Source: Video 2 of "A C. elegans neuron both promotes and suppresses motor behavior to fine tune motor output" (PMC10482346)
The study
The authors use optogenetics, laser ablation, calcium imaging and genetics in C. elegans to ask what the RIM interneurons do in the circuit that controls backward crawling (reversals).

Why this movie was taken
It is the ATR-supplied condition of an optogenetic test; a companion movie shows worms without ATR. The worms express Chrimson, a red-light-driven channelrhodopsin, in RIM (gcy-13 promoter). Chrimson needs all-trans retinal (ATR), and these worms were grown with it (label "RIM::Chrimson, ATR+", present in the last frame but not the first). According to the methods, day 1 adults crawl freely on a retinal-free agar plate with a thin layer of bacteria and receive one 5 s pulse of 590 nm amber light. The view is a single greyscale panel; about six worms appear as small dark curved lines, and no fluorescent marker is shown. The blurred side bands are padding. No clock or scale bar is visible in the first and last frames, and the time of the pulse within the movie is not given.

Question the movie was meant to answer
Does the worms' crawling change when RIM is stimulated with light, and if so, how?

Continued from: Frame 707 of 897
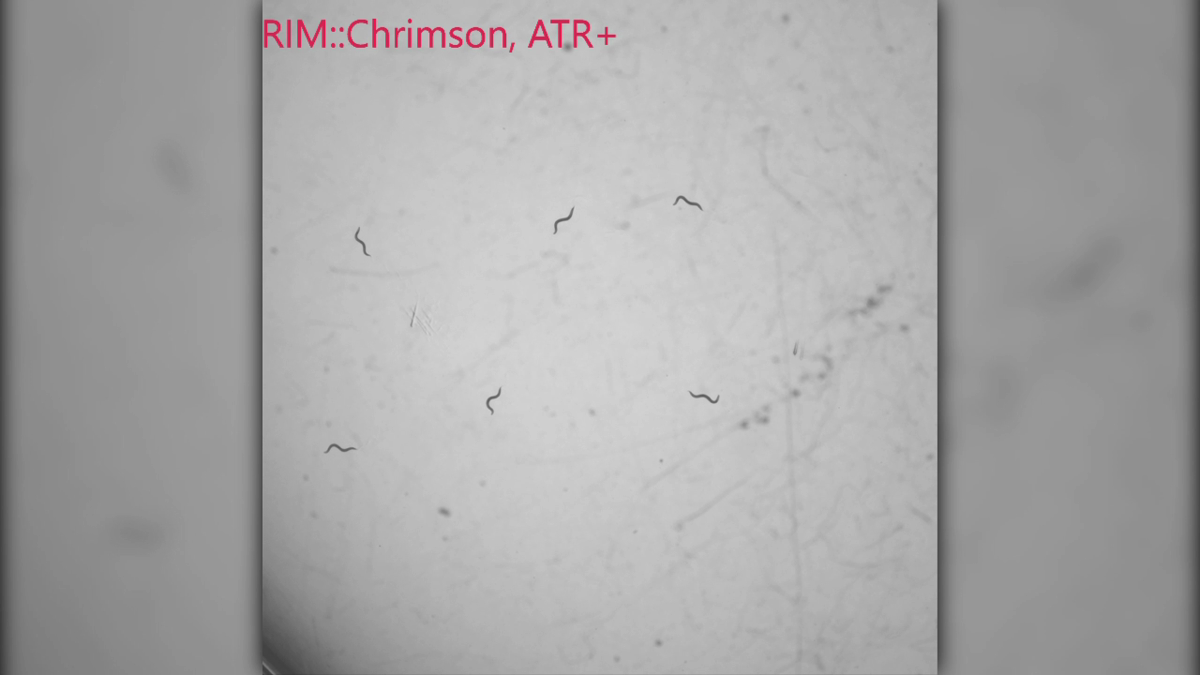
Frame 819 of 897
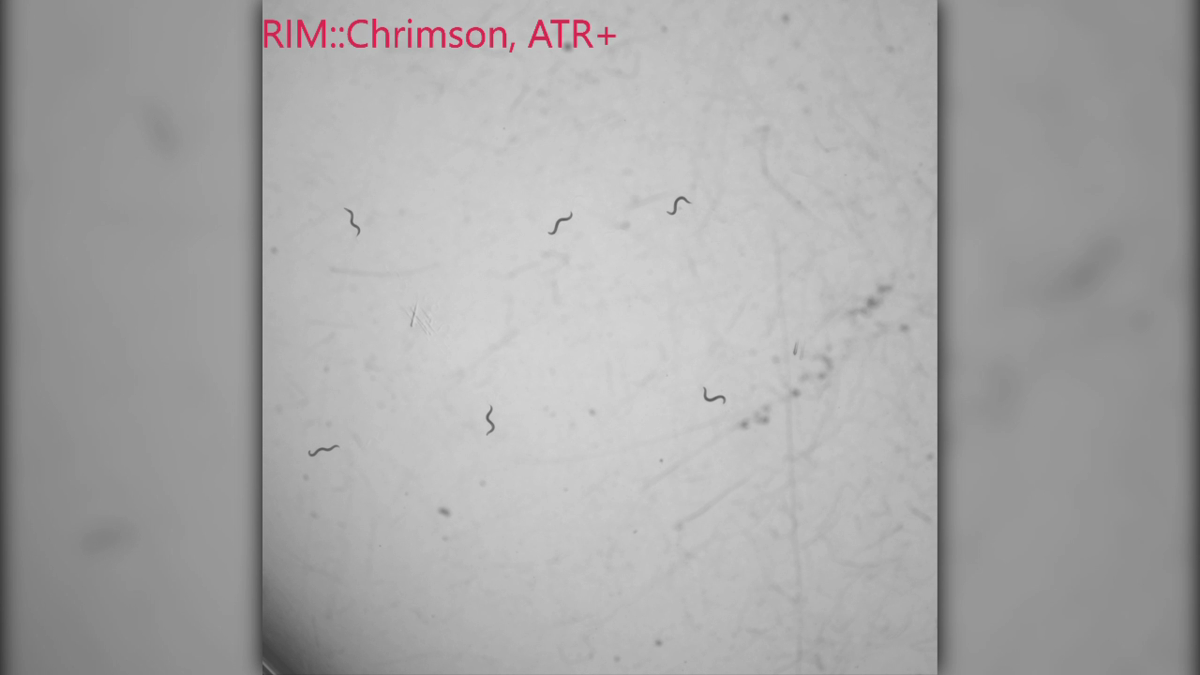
The worms' motor circuits have mostly stayed in steady crawling, but two animals switch direction on their own. The left-hand worm of the upper pair continues for about 0.4 body length until around frame 777, then retraces about 0.3 with its bends largely kept. The lower right worm advances about half a body length, stops at roughly frame 783 and backs by about a quarter, with new bends entering at its tail end. AVA and AVE have probably overcome forward drive in both and recruited A-type motor neurons. This comes more than 8 seconds after presumed light-off with the plate still dim, so spontaneous switches are more likely than lingering RIM activation. Their close timing is probably coincidence, though a small disturbance of the plate would leave the same trace.

The upper left and central worms advance about three-quarters of a body length. The lower left crawls on until about frame 785 and then slows sharply. The upper right worm moves less as its leading end bends onto a new heading.

Spontaneous reversals like these mean that a single backing animal during the pulse would prove little; it was the near-simultaneous switch of five worms that set the response apart.

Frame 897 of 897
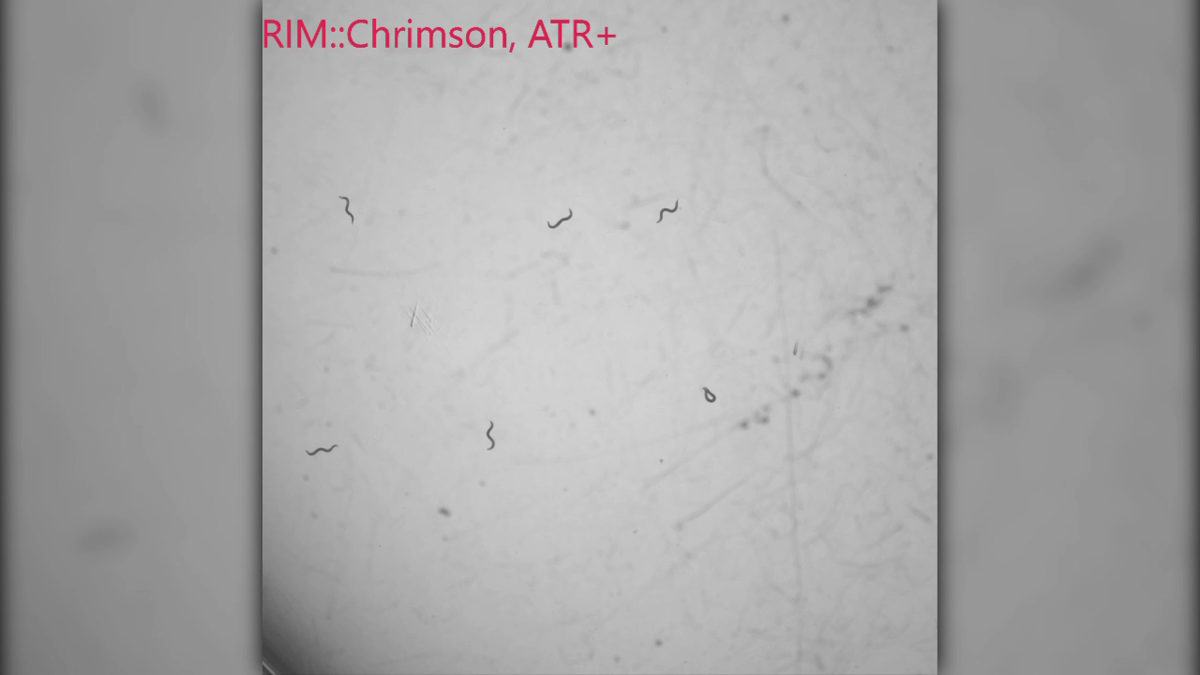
Without light, one worm's motor circuit now links a reversal to a deep turn. The lower right animal backs another quarter of a body length until about frame 845, then curls its head end until it touches the body by about frame 869, and the head slides along to the tail in a closed ring. This is an omega turn about 11 seconds after presumed light-off, following a spontaneous reversal of roughly half a body length. Head motor neurons such as SMD and RIV are probably driving the sustained one-sided contraction.

The left-hand worm of the upper pair also backs for another quarter of a body length, pauses at about frame 857 and starts forward again. The upper left, central and upper right worms crawl on for roughly 0.4 to 0.5 body length. The lower left worm advances about a tenth, nearly stops and then backs by about as much.

The worms thus reverse, turn and resume individually without stimulation, using the same sequence seen during the pulse. What distinguished the pulse is that all six reversed while the light was on, five of them within about half a second of onset. That points to RIM drive triggering the reversal program; the retinal-free worms must show that light alone does not.

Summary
Crawling direction depends on competition between forward premotor neurons (AVB, PVC, driving B-type motor neurons) and backward ones (AVA, AVD, AVE, driving A-type). RIM connects to the backward group through gap junctions and also releases tyramine and glutamate. Times assume that the brightening between frames 305 and 307 and the dimming between 479 and 481 mark the 5 s pulse, or roughly 35 frames per second. The bright interval in the retinal-free movie is about 160 frames, so seconds are good to about 10%.

For about 8.8 s the worms crawled forward independently, and none reversed; the upper right worm made one omega turn at about 6-8 s. Within about 0.4 s of light onset five of the six stopped and began to back along their own tracks, and the central worm followed after about 1.6 s. First backing runs measured about 0.3 body length (upper right, central), 0.5-0.6 (uppermost, both left worms) and 1.6 (lower right). Four of the five shorter runs gave way to forward crawling or a turn while the light was still on; the lower left worm backed twice before recovering. The lower right worm backed until about 0.5 s after light-off. The upper right worm's reversal led into an omega turn. By about 17 s all six were crawling forward. Two spontaneous reversals followed at about 22 s, one of them leading to an omega turn at about 25 s.

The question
Yes, crawling changed: during the presumed pulse all six worms switched from forward crawling to backing, five of them almost at once. Frames 1 to 307 establish each course, 311 to 449 show the switch, and 449 to 593 show recovery. In the retinal-free companion movie none of six worms reversed during its bright interval; one backed briefly just after it, and another much later. Light alone is therefore an unlikely cause, and the pair of movies supports the view that depolarising RIM triggers reversal. This agrees with other work, in which optogenetic RIM activation drives reversals and, off food, does so without needing tyramine or RIM glutamate (PMC8570696). Each condition is a single trial of six animals, spontaneous reversals occur, and neither RIM nor AVA activity is reported here, so the route through the circuit is inferred.

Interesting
First, most reversals ended before the light did, and two worms (lower left and central) backed a second time. Steady RIM illumination seems to start reversals better than it sustains them. Chrimson current declines slowly during long illumination in cultured cells (PMC5577340), and AVA carries the inhibitory glutamate-gated chloride channel AVR-14, a possible target of RIM glutamate (PMC8570696); forward or turning neurons could also take over. Confidence is moderate in the pattern and low in its cause. Imaging RIM and AVA calcium during pulses of different lengths, with and without *tdc-1*, RIM *eat-4* or *avr-14*, would separate these.

Second, reversal length alone did not predict turning: the upper right worm backed only about a third of a body length yet made an omega turn, while the lower right worm backed 1.6 body lengths and left by opening its S on a new course without closing a ring. Confidence is low with so few animals, and the upper right worm had also turned before the pulse. Measuring reversal length and turn probability across many worms, with and without SMD, RIV or the tyramine receptor SER-2, would test it.

Third, the central worm began backing more than a second later than the others. This could reflect Chrimson level or a stronger forward state at light onset. Confidence is moderate in the delay but low in its cause. Repeating pulses on the same tracked worms while measuring their expression would show whether the delay belongs to the animal or to its state.

